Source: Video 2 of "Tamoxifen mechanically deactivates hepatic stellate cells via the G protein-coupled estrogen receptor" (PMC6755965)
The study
The authors treat primary, culture-activated human hepatic stellate cells with tamoxifen, which acts on estrogen receptors and on the G protein-coupled estrogen receptor (GPER), and test cell mechanics, matrix production and migration.

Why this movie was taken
It belongs to a set on durotaxis (migration directed by substrate stiffness), filmed on polyacrylamide gels of dual rigidity. The other 10-day movies show control cells, tamoxifen plus an ER antagonist, and tamoxifen plus a GPER antagonist. Here the cells had 10 days of tamoxifen (4-hydroxytamoxifen, 5 µM). Single greyscale panel, no fluorescent marker described. The label below the image marks stiff on the left and soft on the right, with an arrow pointing towards stiff. The faint darker lines and bands in the background are not explained in the text. 20 frames; the printed clock runs from 00:00 to 04:45, read as hours:minutes, so about 15 min per frame if evenly spaced. No scale bar is visible.

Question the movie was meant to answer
Does a tamoxifen-treated cell change position or shape on the stiffness gradient, and if it moves, in which direction and how far?

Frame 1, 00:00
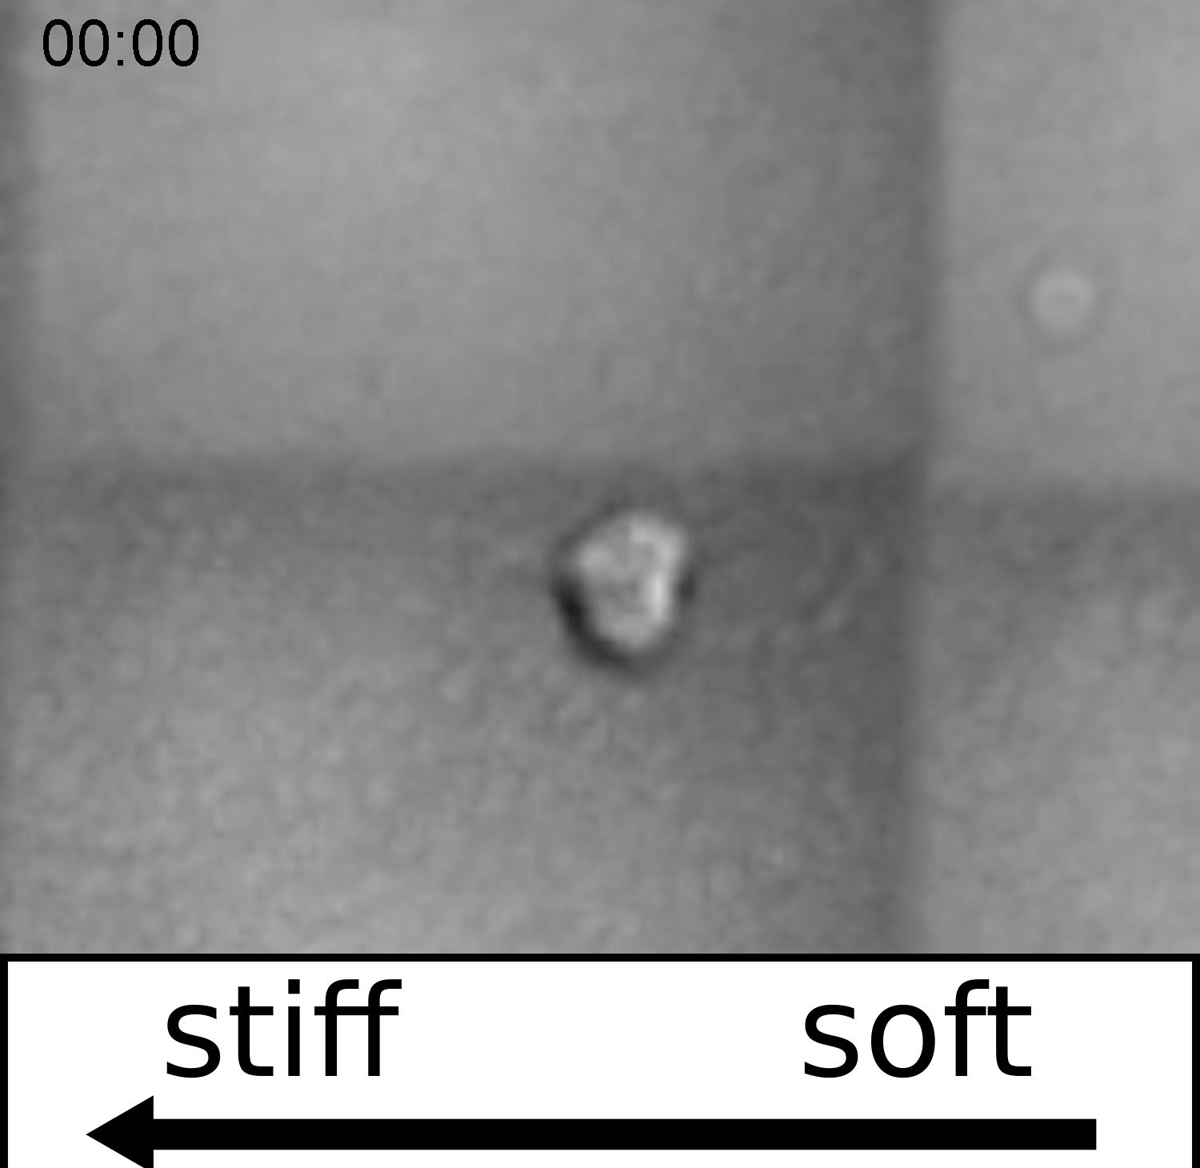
The subject is a single activated human hepatic stellate cell, the liver's main scar-forming cell, on a gel that is stiffer on one side. In other work, activated stellate cells become myofibroblast-like, with actomyosin stress fibres anchored through integrin adhesions. Durotaxis is thought to rely on this machinery: myosin II pulls on the adhesions, those on stiffer gel bear more force and mature, and protrusions there persist, so the cell advances toward stiffness. The experiment asks whether this sensing and pulling still works after 10 days of tamoxifen; the companion antagonist movies test whether any effect runs through ER or GPER.

At the start the cell is compact and rounded, with a bright, lumpy body and a sharp dark rim, the contrast of a thick cell standing tall on the gel. It shows no broad lamella, long process or clear front and rear, so it has not visibly polarised toward either side. Weak adhesion or low contractility after tamoxifen could explain this, but so could recent plating, a locally soft gel, or poor health; one frame cannot separate them. The straight background bands may be tile seams, so I would not read them as the stiffness boundary.

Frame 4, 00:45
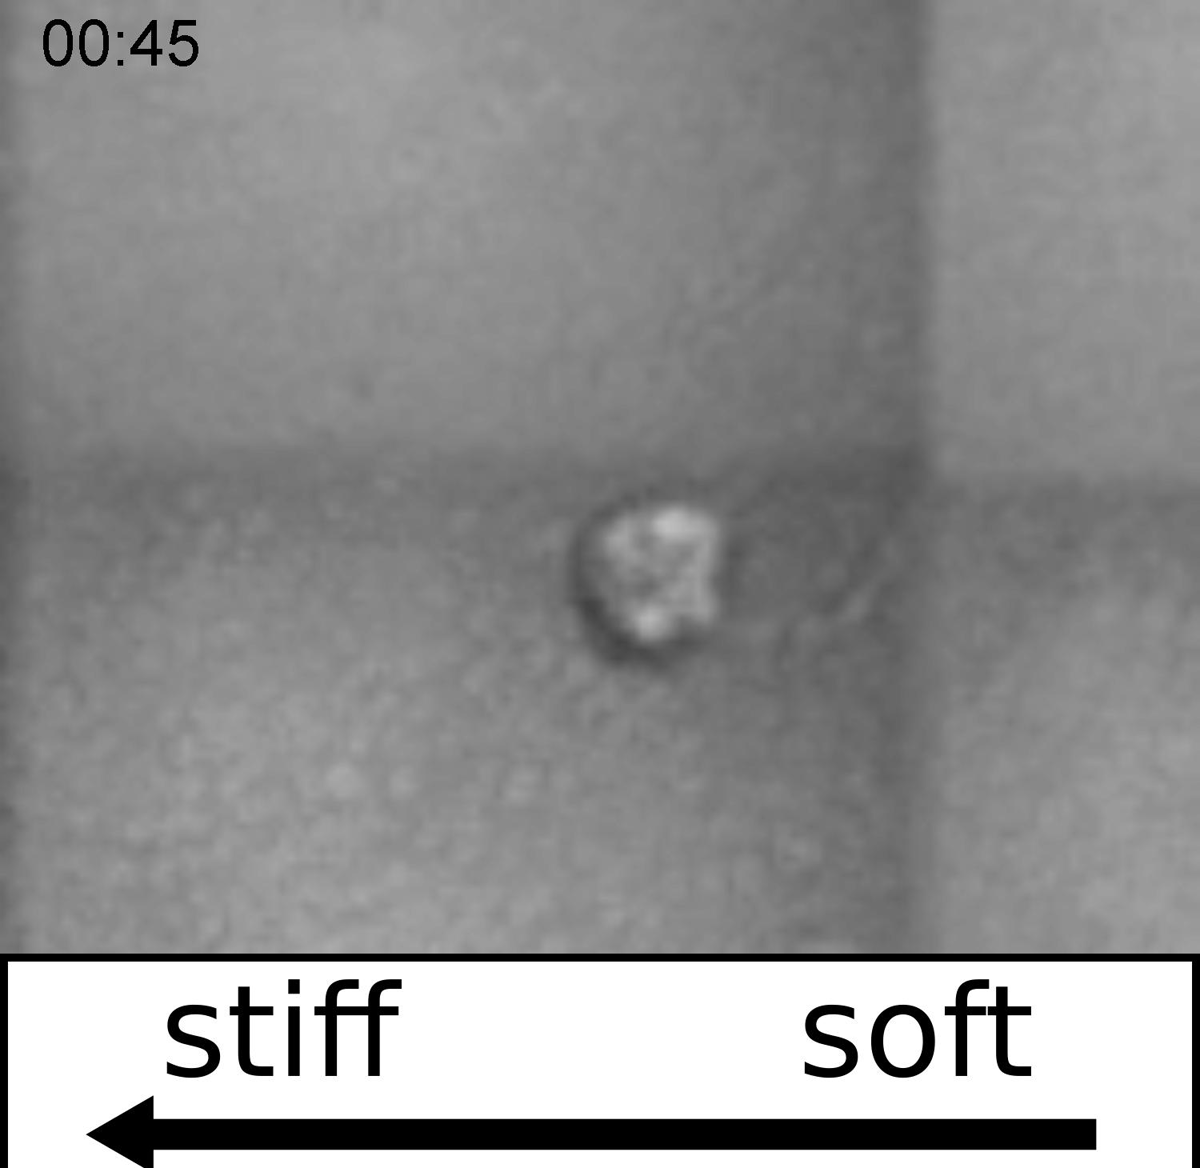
The cell is reworking its shape without crawling. Its body lies nearer the soft side, but gel texture around it has shifted in the same direction and accounts for about two thirds of the displacement; the remainder is around a tenth of the body's width and partly reflects change of shape. There is no clear durotactic movement yet.

The cortex is still active. By 00:15 the body has widened by about a fifth, mostly on its stiff-facing side, and become angular, with a short point there that is already gone by 00:30, while its soft-facing side flattens. This probably reflects actomyosin tension, plus a small protrusion that failed to stabilise through lasting adhesions; a slight focus change could exaggerate it.

A faint curved edge lies beyond the soft-facing side from the start, with a faint line running from it toward the cell. Both keep their place against the gel, and the area they enclose carries a texture that stays the same from frame to frame, as bare gel does. A living lamella would be expected to ruffle and rearrange, so a gel wrinkle or deposited matrix is more likely.

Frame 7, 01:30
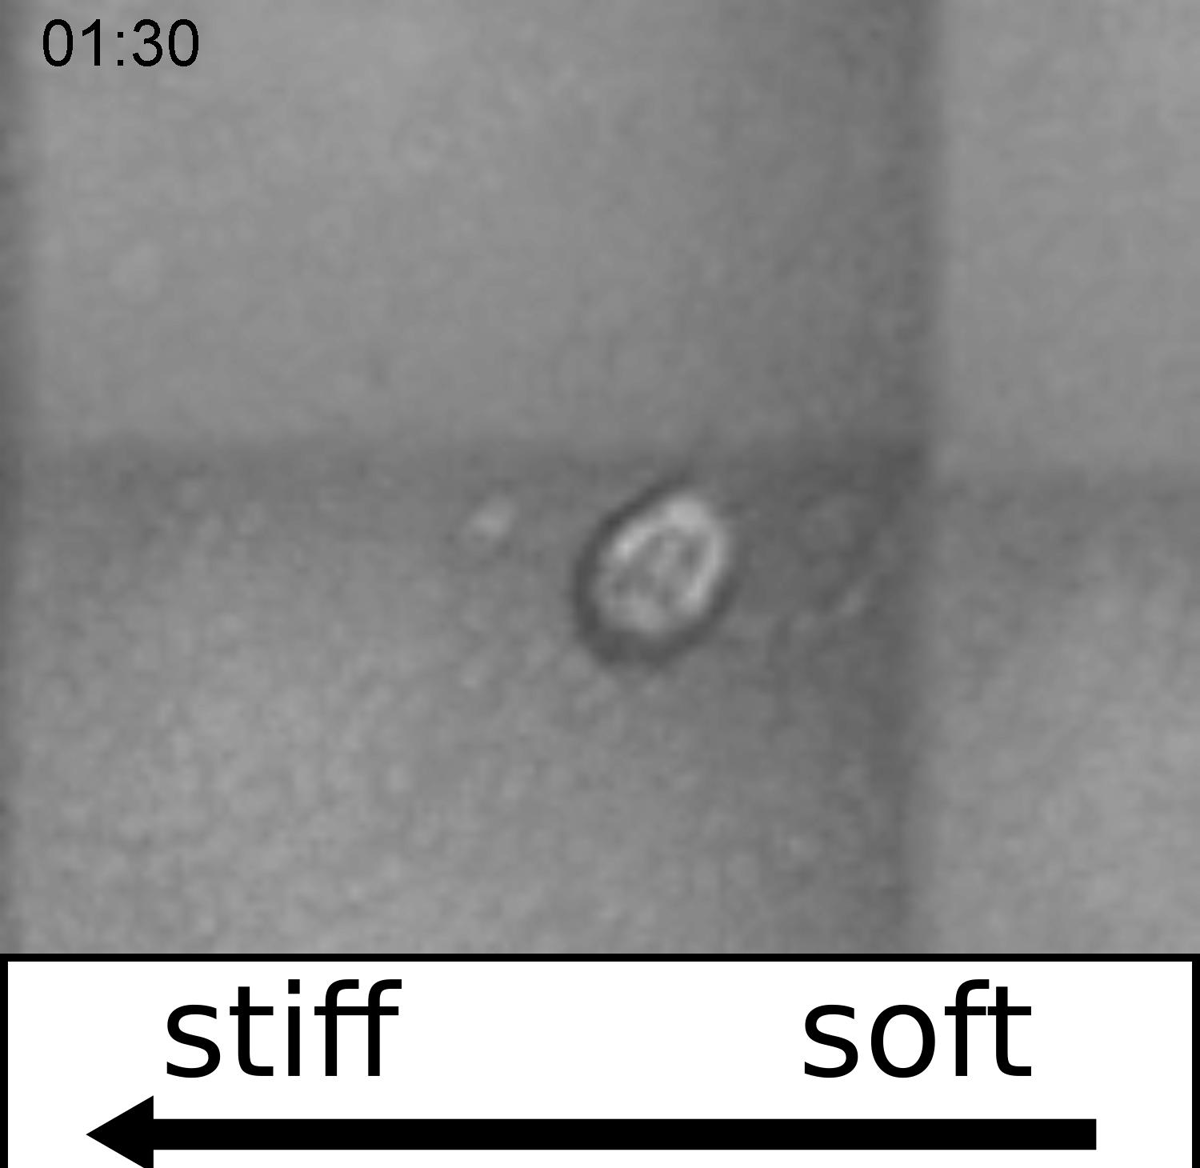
The cell is pulling itself into a smoother, rounder-edged shape without migrating. The notch on its soft-facing side fills by 01:00, and by 01:30 the lumpy, angular body has become a smooth oval with a continuous dark rim. Its long axis lies oblique to the stiffness gradient, so the elongation does not look like durotactic polarisation. Cortical actomyosin tension, acting with few strong adhesions to hold out corners, could produce this, as could surface lumps or blebs being drawn back in. A small focus change could add to the smoothing.

The body keeps its distance from nearby gel texture; shifts between frames are shared drift, so net movement is essentially zero.

The faint edge beyond the soft-facing side neither advances nor retracts, as expected of a feature of the gel. The round outline inside it at 01:30 was not there before, and a similar soft blob lay on the edge at 01:15, so it is probably a particle floating past rather than a nucleus or vacuole in a spread part of the cell.

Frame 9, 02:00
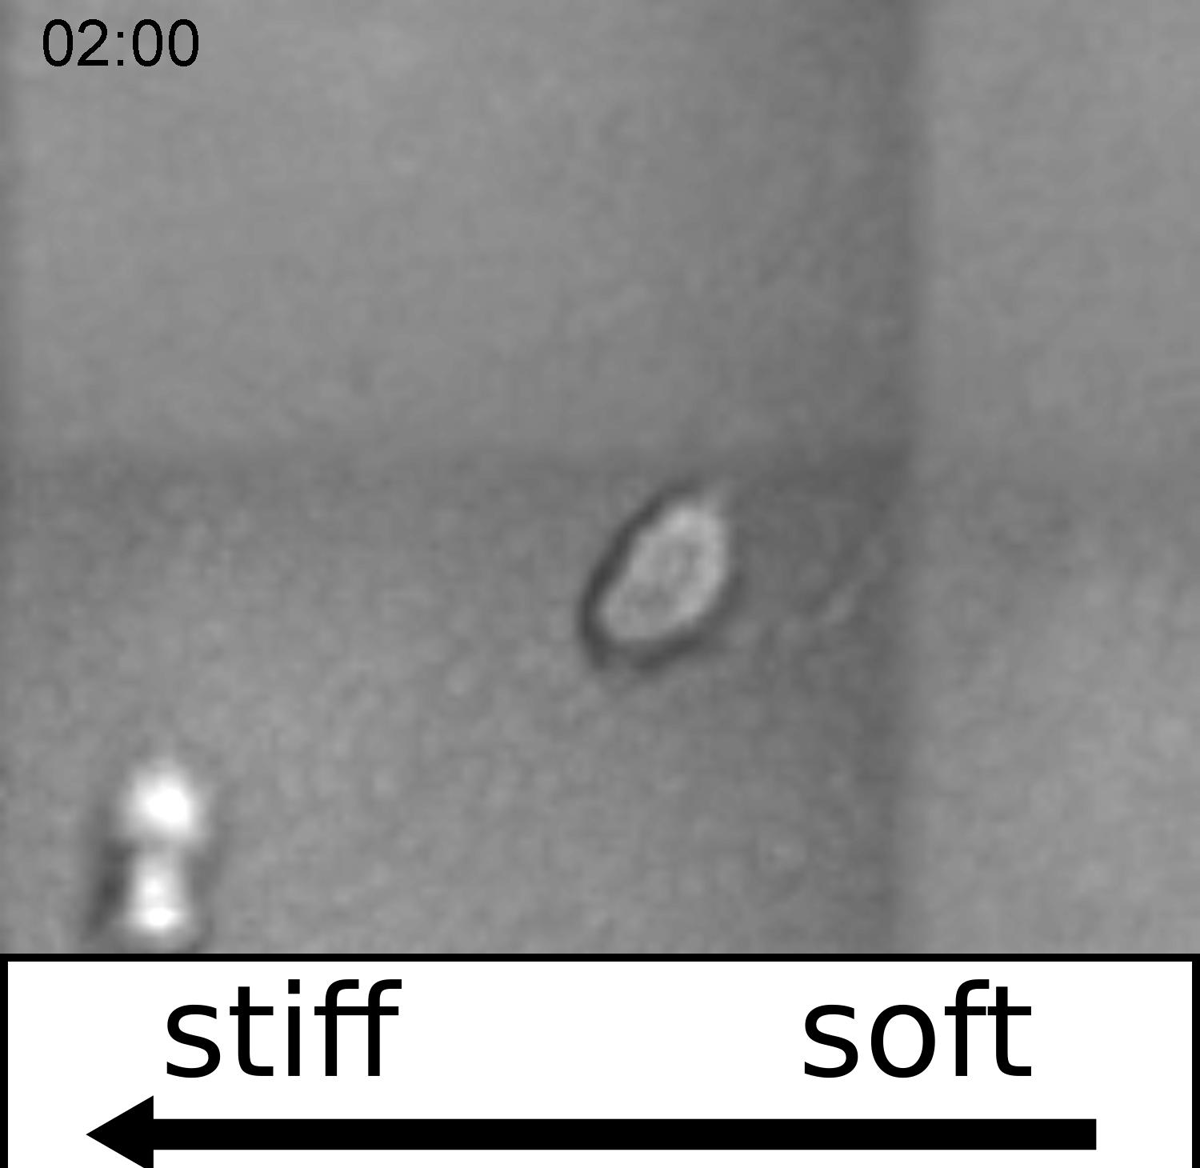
The cell is shifting from a smooth oval to a teardrop, the first lasting sign of asymmetry, and it is edging away from stiffness rather than toward it. By 01:45 it has narrowed and drawn one end into a point, which at 02:00 persists as a small tip facing obliquely away from the stiff side, while its stiff-facing flank flattens. The tip could be a short actin-driven protrusion, or membrane held at one adhesion while cortical myosin draws in the rest; neither end yet shows a broad leading edge.

Against the gel texture, the body's centre has moved toward soft by about a fifth of its starting width, mostly by 01:45. The stiff-facing flank withdraws further than the soft-facing flank advances, so this is a narrowing cell pulling in its stiff side more than one crawling on a stable front. The faint edge on the soft-facing side has not moved, and the round outline inside it is gone, which fits a passing particle.

The two bright lobes toward the stiff side are absent at 01:45 and present at 02:00. They are probably loosely attached, rounded cells or debris carried in by the medium, not durotaxing cells.

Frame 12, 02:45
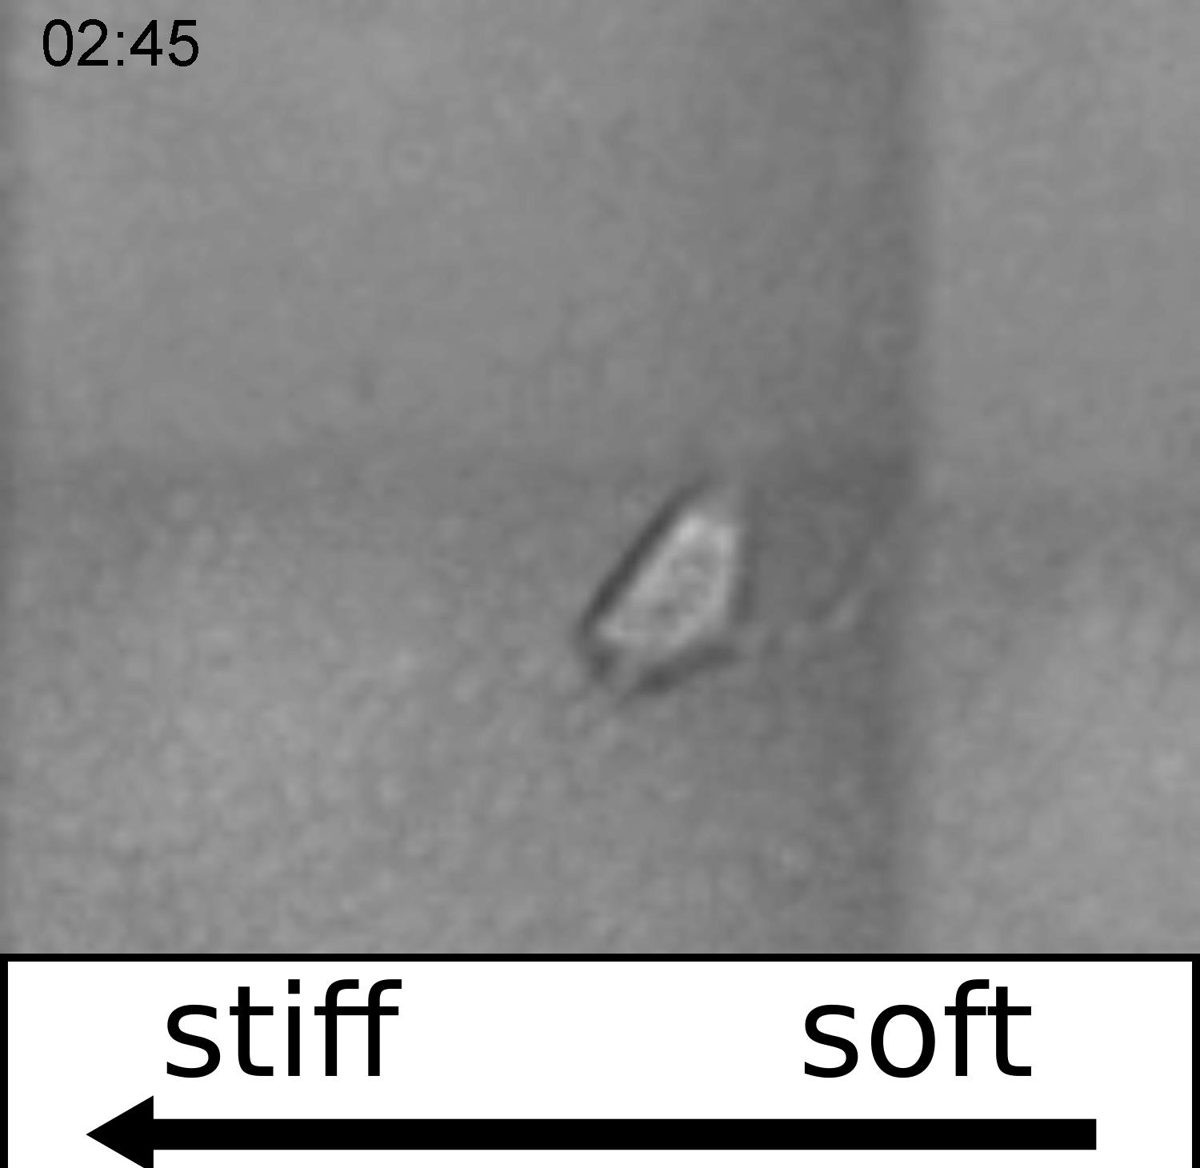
The cell is pulling its outline taut between a few corners, so it is still gripping the gel, but it is not migrating. It is little changed at 02:15. By 02:30 its soft-facing flank has straightened and a corner has formed at that flank's base; by 02:45 the stiff-facing flank is straight too, and the teardrop has become a kite. Straight edges between corners are typical of cells whose actomyosin cortex pulls against discrete adhesions, so the corners are probably attachment sites. This weakens the idea that the cell barely adheres or cannot contract, though it says nothing about force.

Relative to the gel texture, the body has spread slightly, mainly across the gradient, with no net advance toward stiffness. The new soft-facing corner forms close to the end of the faint line that runs to the curved edge beyond it. That line has been there since the first frames and does not move as the corner forms, so it is not a new process of the cell; an adhesion catching on this gel or matrix feature is possible but only a guess.

The bright lobes are gone by 02:15, supporting loose, medium-borne material rather than attached cells.

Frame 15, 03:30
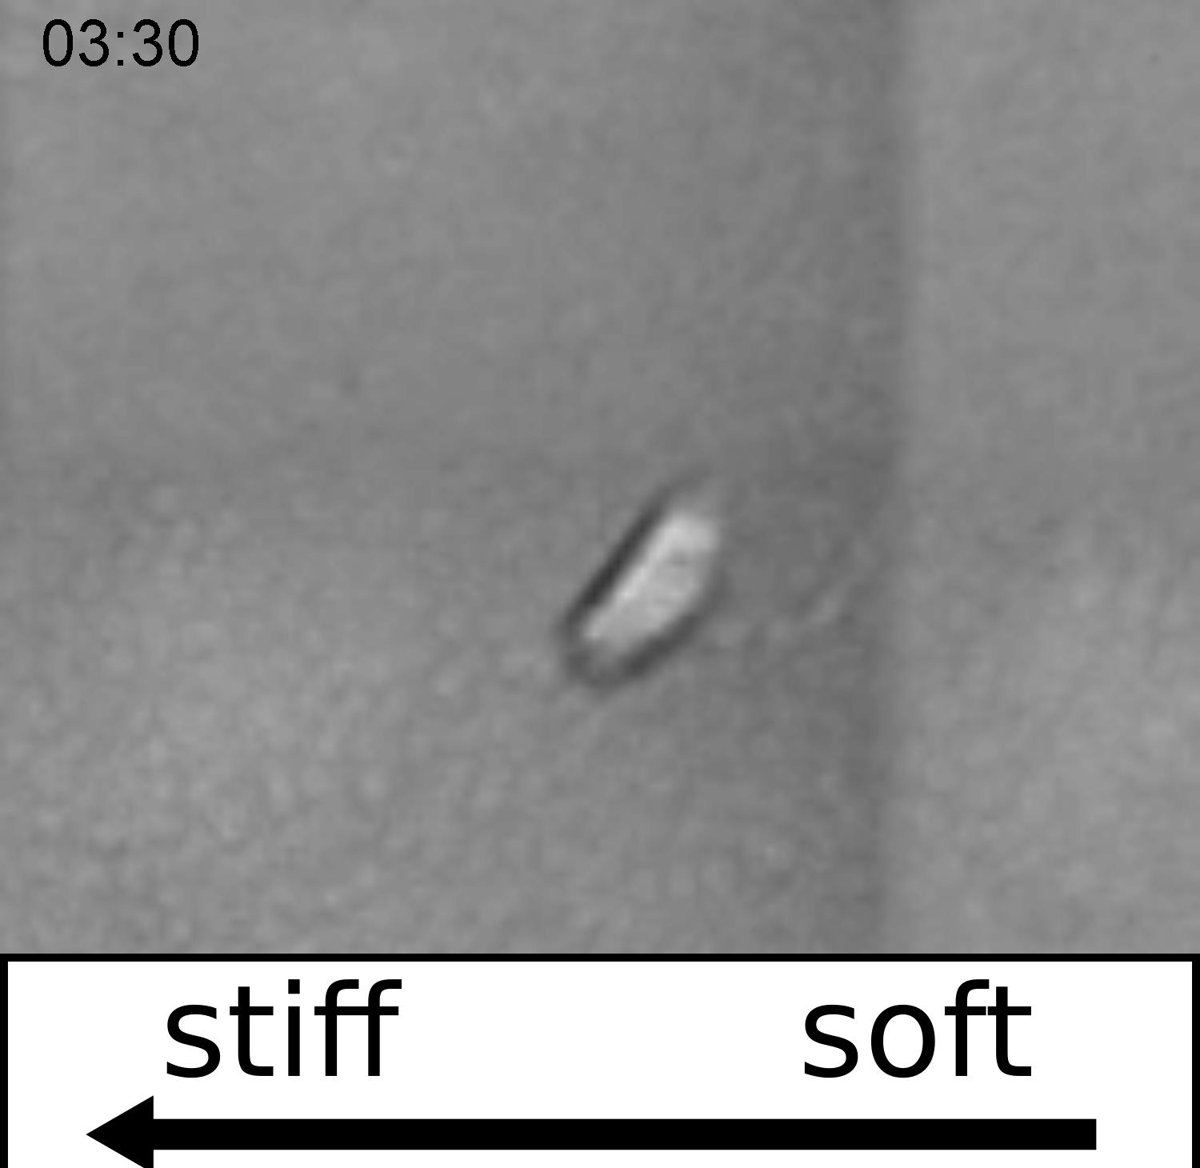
The cell is giving up part of its footprint on the soft-facing side and contracting into a narrow rod, without migrating. Most of this happens by 03:00, when the soft-facing basal corner is drawn in. The kite then smooths, and by 03:30 the body is roughly a quarter narrower at much the same length. The likely process is release of a weak adhesion at that corner under cortical actomyosin tension, while the rod's ends stay held. The stronger edge contrast fits a body that has thickened as it narrowed, though focus could contribute.

Losing grip on the soft side could be the rear retraction of a durotactic step, but the stiff-facing flank does not advance: its shift toward stiffness matches that of nearby gel texture. The long axis also remains oblique to the gradient.

The faint edge beyond the body stays put as the corner withdraws, and the texture between them does not change, so the cell is not visibly pulling on a lamella there. This again favours a feature of the gel or matrix.

